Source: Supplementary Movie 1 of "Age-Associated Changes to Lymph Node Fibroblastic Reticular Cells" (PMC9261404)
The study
The authors ask how the lymph node environment differs between young (2-3 months) and aged (16-20 months) mice, and whether this affects naive T cells, using live two-photon imaging, staining, cell transfer and stromal cell analysis.

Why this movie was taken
It is the young-host condition. GFP-expressing naive CD8+ T cells (green) from a young mouse were injected into a young wild-type C57BL/6 mouse; 24 h later an inguinal lymph node was cut into 300 µm slices and filmed live at 37°C. Cyan is label-free second-harmonic signal from collagen, which marks the lymph node capsule. Single panel, maximum projection through 40 µm depth. Stated interval 15 s; printed clock runs from 0 to about 16 min 36 s over 60 frames. Scale bar 100 µm.

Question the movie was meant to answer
How do naive T cells move in a young lymph node slice, and how are they placed relative to collagen?

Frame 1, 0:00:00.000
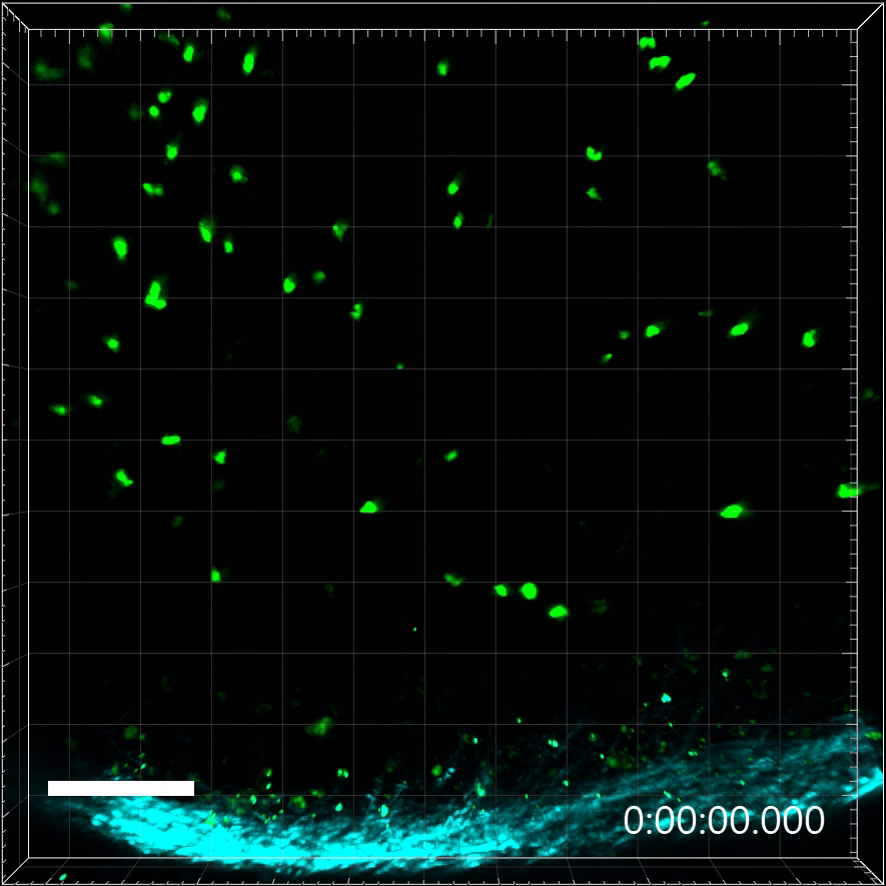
Naive CD8+ T cells patrol the lymph node for antigen. In intact nodes, they enter through high endothelial venules and crawl through the T-cell zone along fibroblastic reticular cells, whose CCL19 and CCL21 act on CCR7 to help hold them there and supply part of the drive to move (PMC4755752), so that each meets many dendritic cells. This slice has no blood or lymph flow, so it tests the crawling itself, in a stroma that should be young, rather than normal entry and exit.

Twenty-four hours after transfer, the GFP+ cells have homed and spread singly through the parenchyma, more densely on one side of the slice. They are only the transferred fraction; the host lymphocytes and reticular cells packed between them are unlabelled. Many are elongated or bent rather than round, which suggests polarised, crawling cells, though a single projection cannot show motion and overlapping cells can mimic such shapes.

Collagen second-harmonic signal forms a dense fibrous capsule, with fine strands reaching inward. Nearly all bright T cells lie over 100 µm from the dense capsule, leaving a sparsely populated band that is probably B-cell follicle and subcapsular territory, although no marker confirms this. The small specks along the capsule, some appearing in both channels, are probably autofluorescent macrophages or debris rather than T cells.

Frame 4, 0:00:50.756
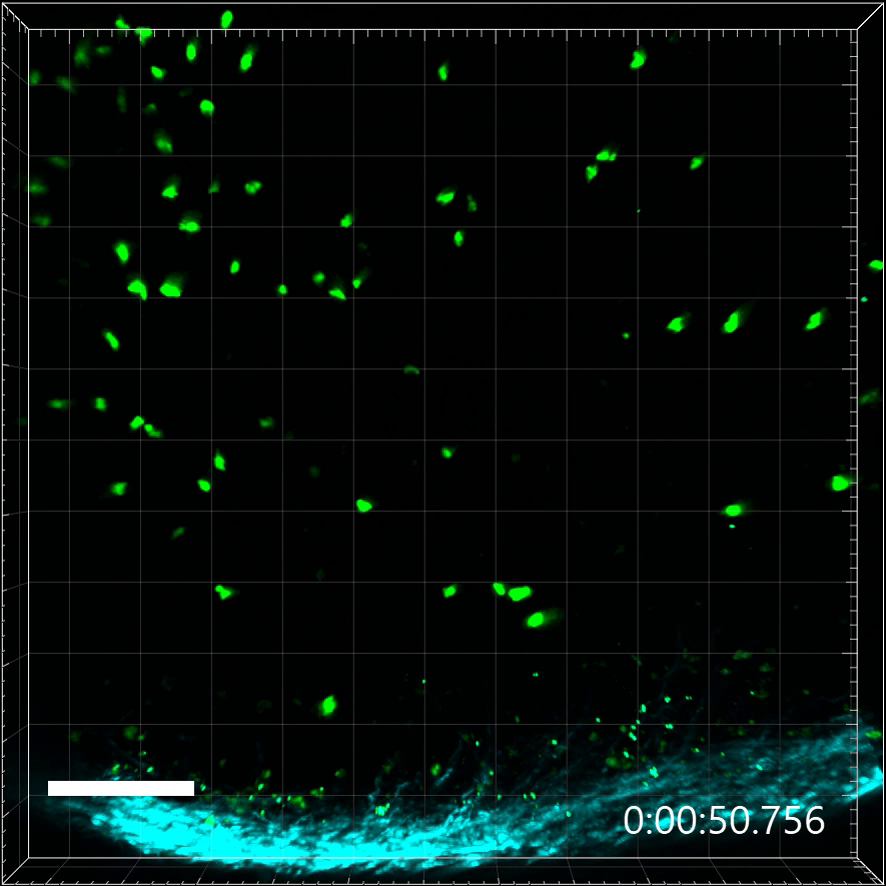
The naive T cells are crawling, each on its own course. Against a fixed capsule, one of the cells nearest it slid about 14 µm sideways in 51 s, near 17 µm/min, and others covered similar distances in different directions, while several in the same field barely moved or only changed shape. Such scatter argues against slice drift or a shared chemotactic pull and fits chemokinesis on a reticular network: in other work, CCR7 signalling activates Rac and explains part of this motility, while myosin IIA supplies the contraction needed in such tight tissue (PMC4755752). The slow cells may be pausing, turning or moving in depth, which the projection hides.

One bright bent shape resolves into two cells, so it was an overlap. Within the sparse band, one dim cell brightened as it moved about 15 µm away from the capsule, probably coming better into focus; the band is therefore accessible to T cells.

The specks near the capsule split into two kinds: dim, stationary ones, probably autofluorescent resident cells, and two-channel points that come and go between frames, more likely debris.

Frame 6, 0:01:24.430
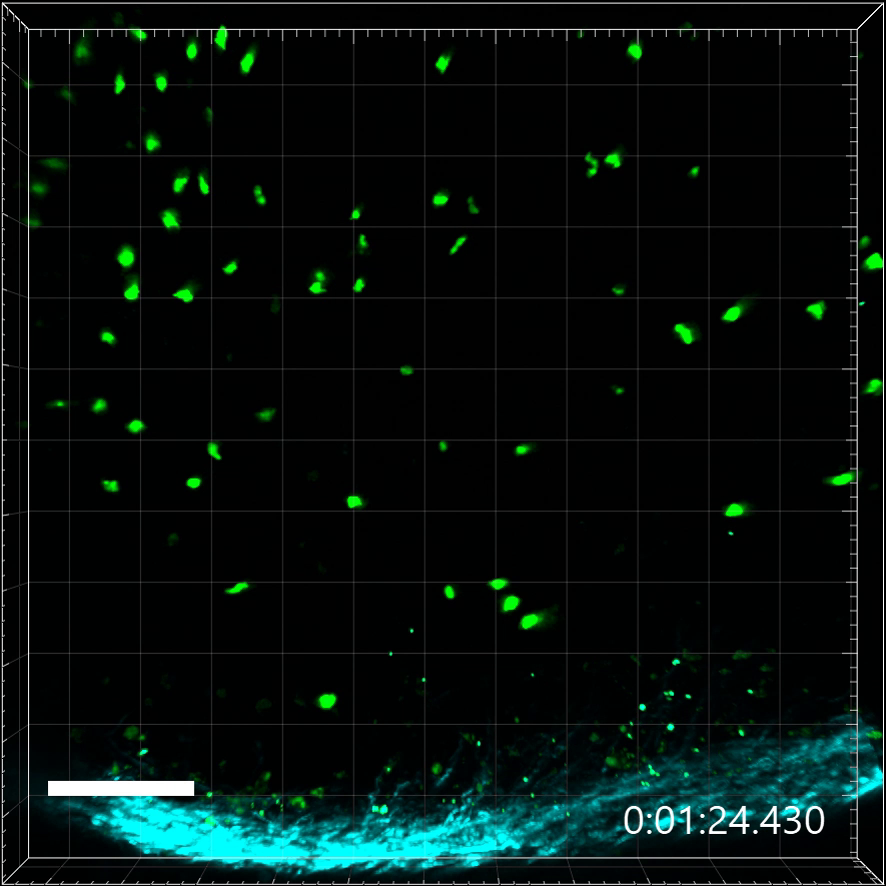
The naive T cells keep their courses from one frame to the next, so part of this motion is directed crawling rather than shape jitter. In the dense region, one cell advanced about 14 µm in two equal steps over 34 s, near 24 µm/min, while its neighbour travelled about 9 µm roughly the opposite way. With the capsule still, this further weakens slice drift.

A third fast cell drew up beside one that stayed put; this may be a chance meeting or an overlap in depth, since host dendritic cells and reticular fibres are unseen. Another changed from oval to a thin spindle about 14 µm long with little displacement, probably stretching before it pulled its rear forward.

Several dim cells brightened and one bright cell faded while moving about 11 µm. GFP content cannot plausibly change so quickly, so these cells are probably crossing the limits of the imaged depth, and projected speeds understate their true motion.

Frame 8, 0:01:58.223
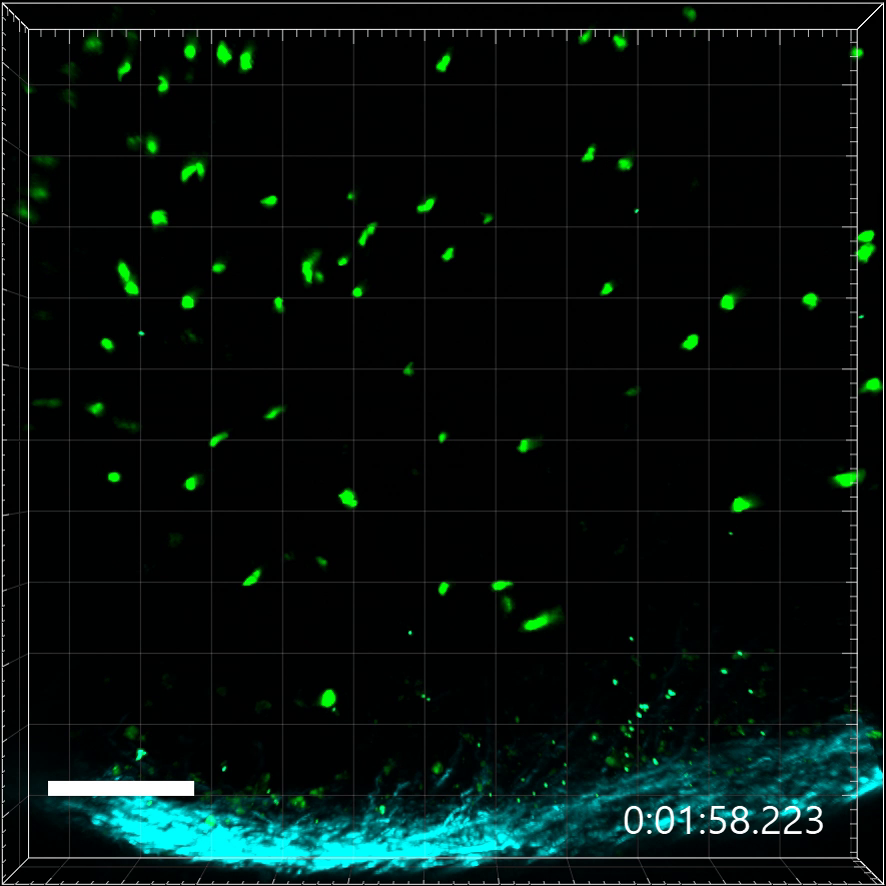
The naive T cells are crawling in bouts, and one cell now shows the stretch-then-pull cycle suspected earlier. The thin spindle travelled about 10 µm along its long axis in 34 s and shortened as it went, as expected if myosin II contracts the rear after the front extends. Nearby, another cell bent from upright into a curve, then became compact and nearly transverse with little displacement, so it was probably turning.

Neighbours still choose separate courses: one dim cell covered about 14 µm, near 25 µm/min, while the cell beside it moved about 10 µm the other way. Two pairs drew together until their outlines met, but with depth collapsed these may be crossings rather than contacts.

One bright cell faded almost away while another brightened nearly in place, which adds to the evidence for movement in depth. The T cell closest to the capsule only changed shape, and none visibly joined the collagen.

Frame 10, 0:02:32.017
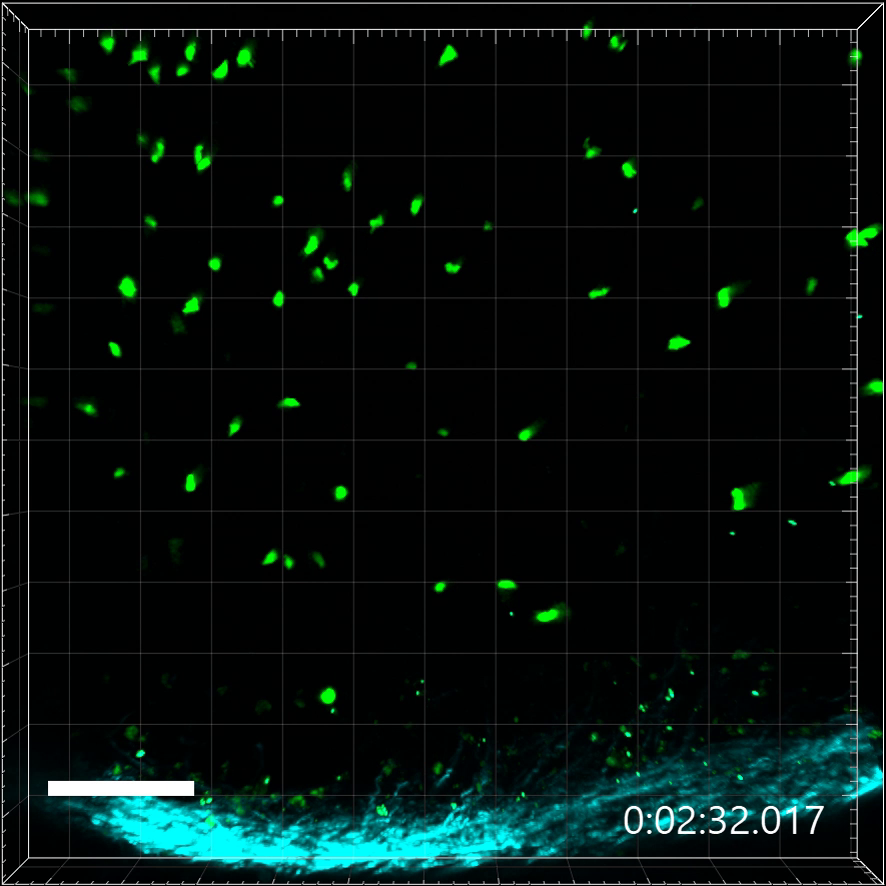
The naive T cells keep crawling in bursts, and the fastest stretch so far belongs to a cell deep to the sparse band. It advanced about 18 µm obliquely away from the capsule in 34 s, near 32 µm/min, in two similar steps, stopping roughly a cell length from a cell that brightened but hardly moved. Two cells further inward took similar oblique courses of about 12-13 µm, and one stretched before shortening. They may share aligned reticular fibres, but three cells could match by chance, and a cell in the far cluster moved about 12 µm toward the capsule, so a common pull remains unlikely.

One touching pair collapsed into a single compact outline, probably stacked in depth; this need not be contact. Elsewhere two bright cells dimmed while a faint one brightened as it moved about 11 µm, as expected for cells crossing the imaged depth.

The T cell nearest the capsule rounded slightly and stayed put, probably pausing.

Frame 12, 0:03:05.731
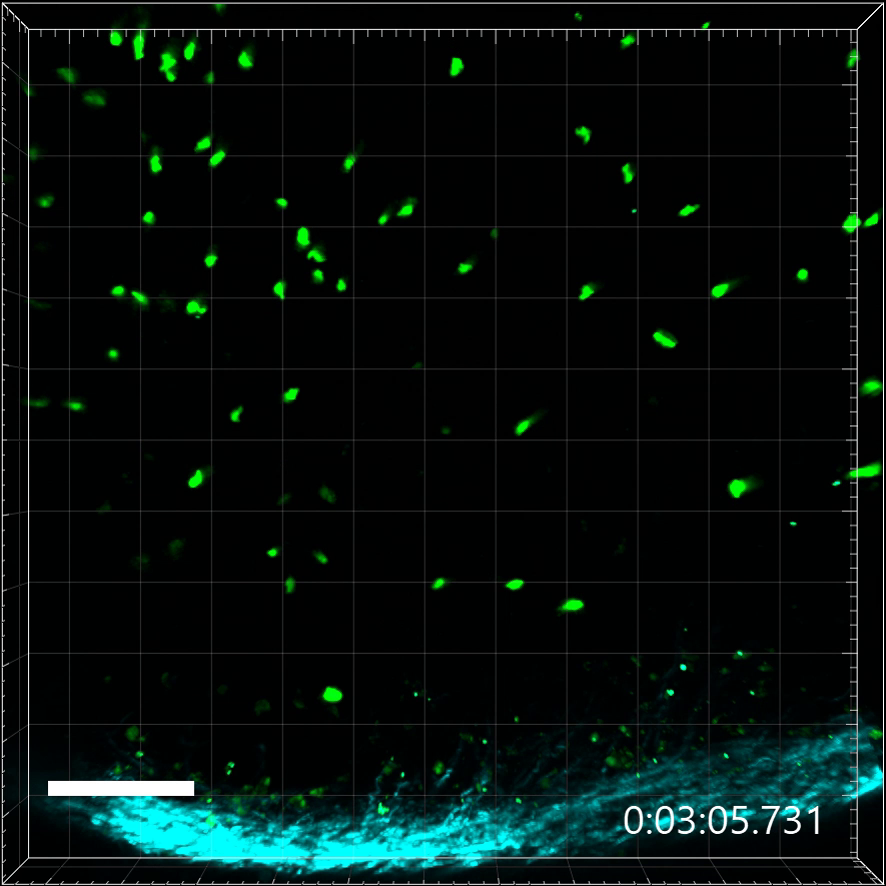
The naive T cells keep crawling in bursts, and one of the fastest runs is now beside the sparse band. A cell there travelled about 17 µm, mainly along the capsule, in two similar steps, near 31 µm/min, while a dim cell elsewhere near the band's edge moved about 16 µm toward the capsule. Such opposed courses still fit individual searching better than a shared pull.

Another cell stretched into an 18 µm spindle, then became compact about 14 µm ahead, a further example of front extension followed by rear retraction. The faint tails on several cells share one direction and are probably depth blur, not uropods.

A compact outline in the dense region opened into two cells about 16 µm apart. It is probably the pair seen merging earlier, which suggests a brief crossing without stable adhesion.

One bright cell almost faded; another dimmed, then recovered, again suggesting movement in depth. The T cell nearest the capsule elongated along it, perhaps repolarising, but shifted only about 3 µm.

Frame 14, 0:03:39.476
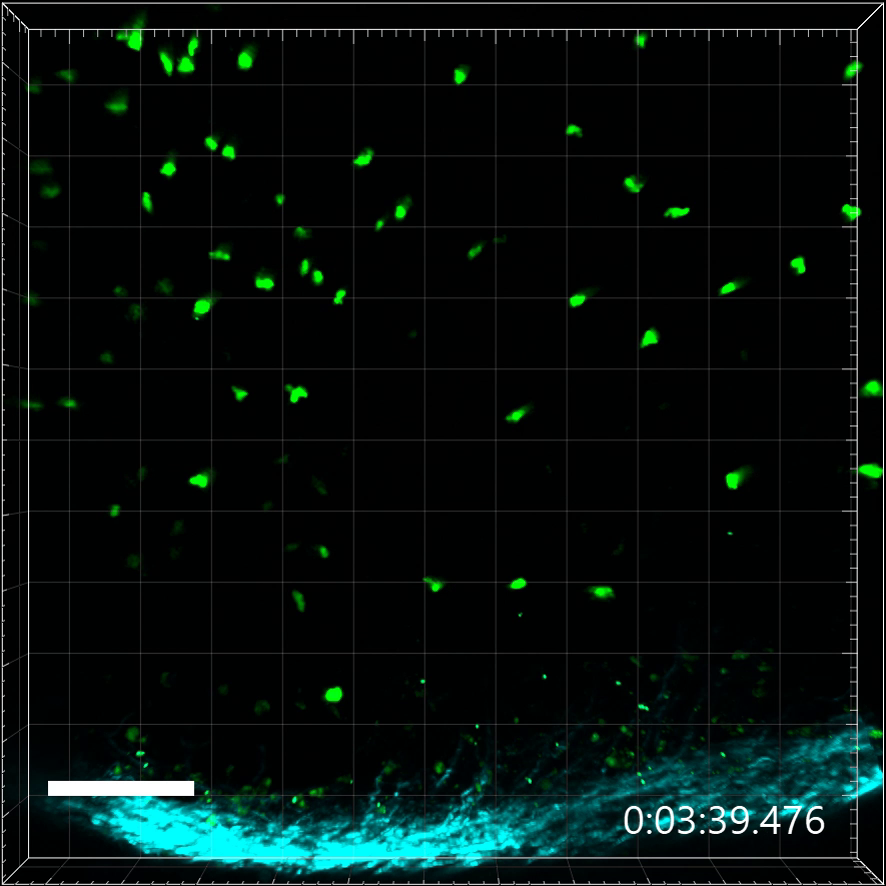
The naive T cells keep searching individually, and the runner beside the sparse band has sped up to the fastest stretch so far. It covered about 22 µm further along the capsule in two nearly equal steps, close to 39 µm/min, extending its run to about 39 µm over 67 s. Its two nearest neighbours barely shifted, so this burst probably reflects that cell's own polarity and local footing more than a regional cue.

In the dense region, one cell swung from upright to transverse, then became compact about 8 µm away, as expected if it formed a new front and pulled in its rear. Another grew branched with little displacement, perhaps testing competing protrusions before choosing a path.

Three neighbouring cells dimmed together while a cell close by stayed bright. Separate movements in depth are likely, though slight local tissue shift could contribute. At the band's edge, one cell faded while travelling about 13 µm, favouring true depth migration there.

The T cell nearest the capsule rounded again without advancing, so its earlier elongation did not start a sustained run.

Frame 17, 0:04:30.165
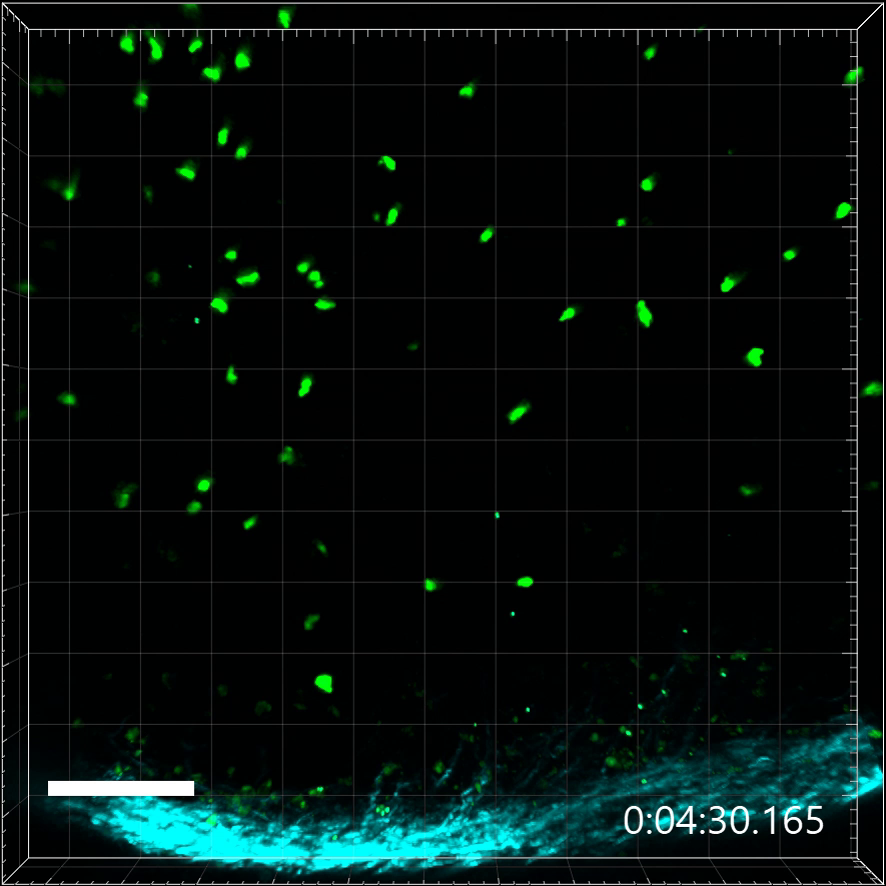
The T cell closest to the capsule has ended its pause: it lengthened, re-angled and moved about 10 µm inward, away from the collagen. Another cell in the sparse band crawled about 18 µm toward the capsule in the same 51 s, near 21 µm/min. These opposed courses again fit individual searching, with collagen neither drawing nor holding the T cells.

In the dense region, the cell seen branching has settled on one axis, lengthening and shifting about 7 µm, as expected if one protrusion won and the others retracted. A neighbour swung from upright to transverse, then moved along its new axis. Two cells beside it stayed nearly in place, side by side, throughout; they may be pausing or examining an unseen dendritic cell.

At the band's edge, one bright cell faded away while moving sideways, whereas another, deeper in, brightened almost in place. Such mixed changes favour separate depth migration, though several cells dimming on that side leave room for slight local tissue shift.

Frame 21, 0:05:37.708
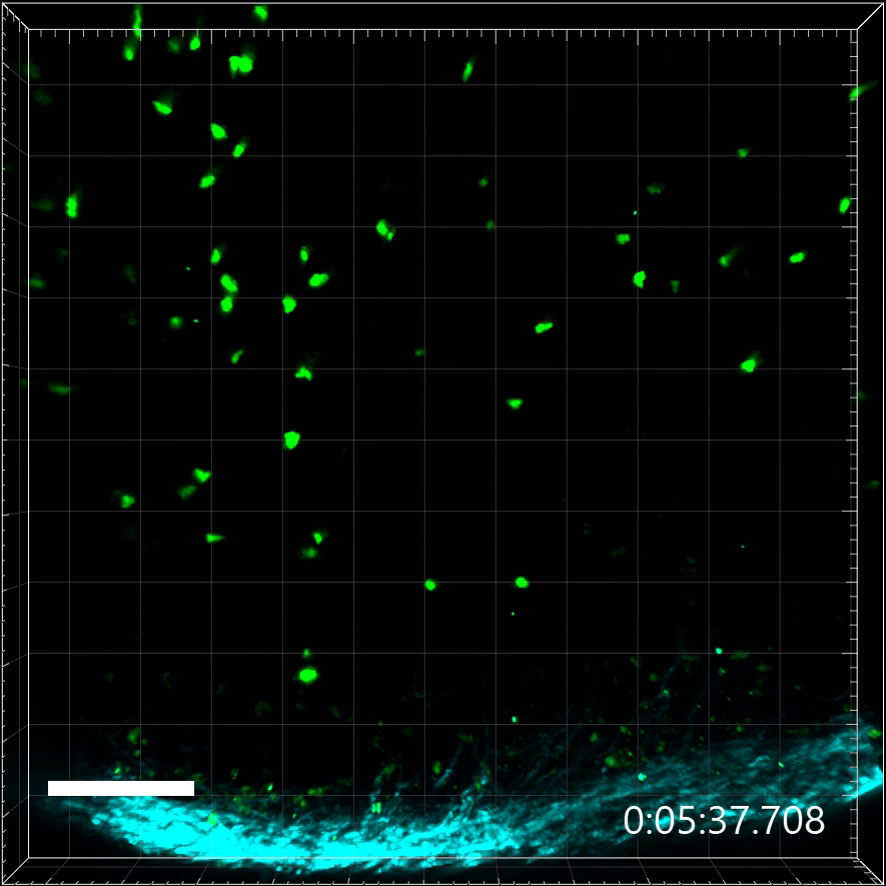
The naive T cells again sustain runs for over a minute, not only short bursts. In the dense region, one transverse cell crawled about 24 µm along its long axis in four similar steps, near 21 µm/min, then ended compact, as expected if front-rear polarity held and the rear then caught up.

Meetings look temporary, but not because every cell moves. The pair lying side by side overlapped, then parted to about 20 µm as one member moved off; the other has stayed within about 5 µm of one spot since 0:00. That cell may be arrested on an unseen dendritic cell or simply immotile, and the movie cannot say which. Nearby, another cell turned upright and stayed end to end with a neighbour for about 34 s; depth overlap remains possible.

In the sparse band, a dim cell covered about 22 µm toward the capsule, while the T cell closest to the collagen moved about 12 µm, mostly along it. Two others there barely shifted, one rounding up, probably paused.

Two cells faded almost in place as one brightened over a 12 µm inward move, again suggesting separate depth migration.

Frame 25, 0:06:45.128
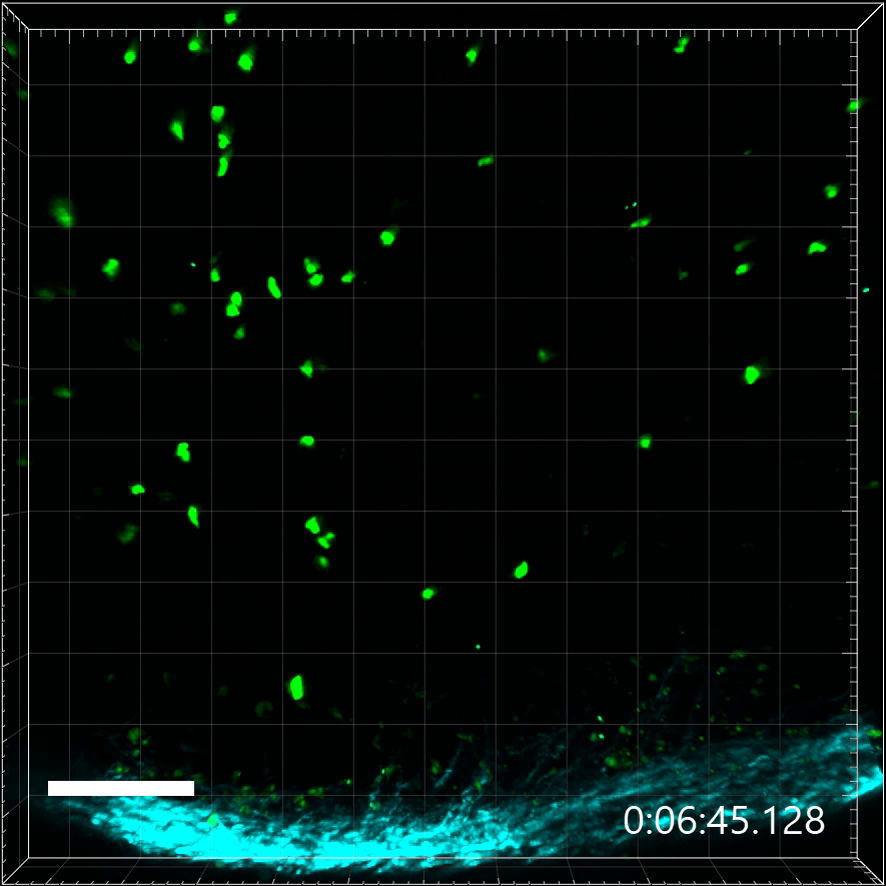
The naive T cells still search individually, but neighbours may share paths. Two cells between the dense region and the capsule ran almost parallel, about 21 µm each in 67 s (near 19 µm/min), away from the collagen. In the dense region, three scattered cells each moved about 12-15 µm inward and lined up in single file, as expected if they shared a reticular fibre, though the stroma is unlabelled and three cells could align by chance. Another cell farther along the slice sped up over about 20 µm toward the capsule, so a common pull remains unlikely.

One end-to-end pair stayed together throughout, which qualifies the earlier view that meetings are brief; shared footing, contact or depth overlap could each explain it.

One cell emerged and brightened almost in place while others faded, favouring vertical migration over local tissue shift.

The T cell closest to the collagen turned from transverse to upright and moved about 11 µm obliquely toward it, reversing its earlier inward course, without joining the capsule.

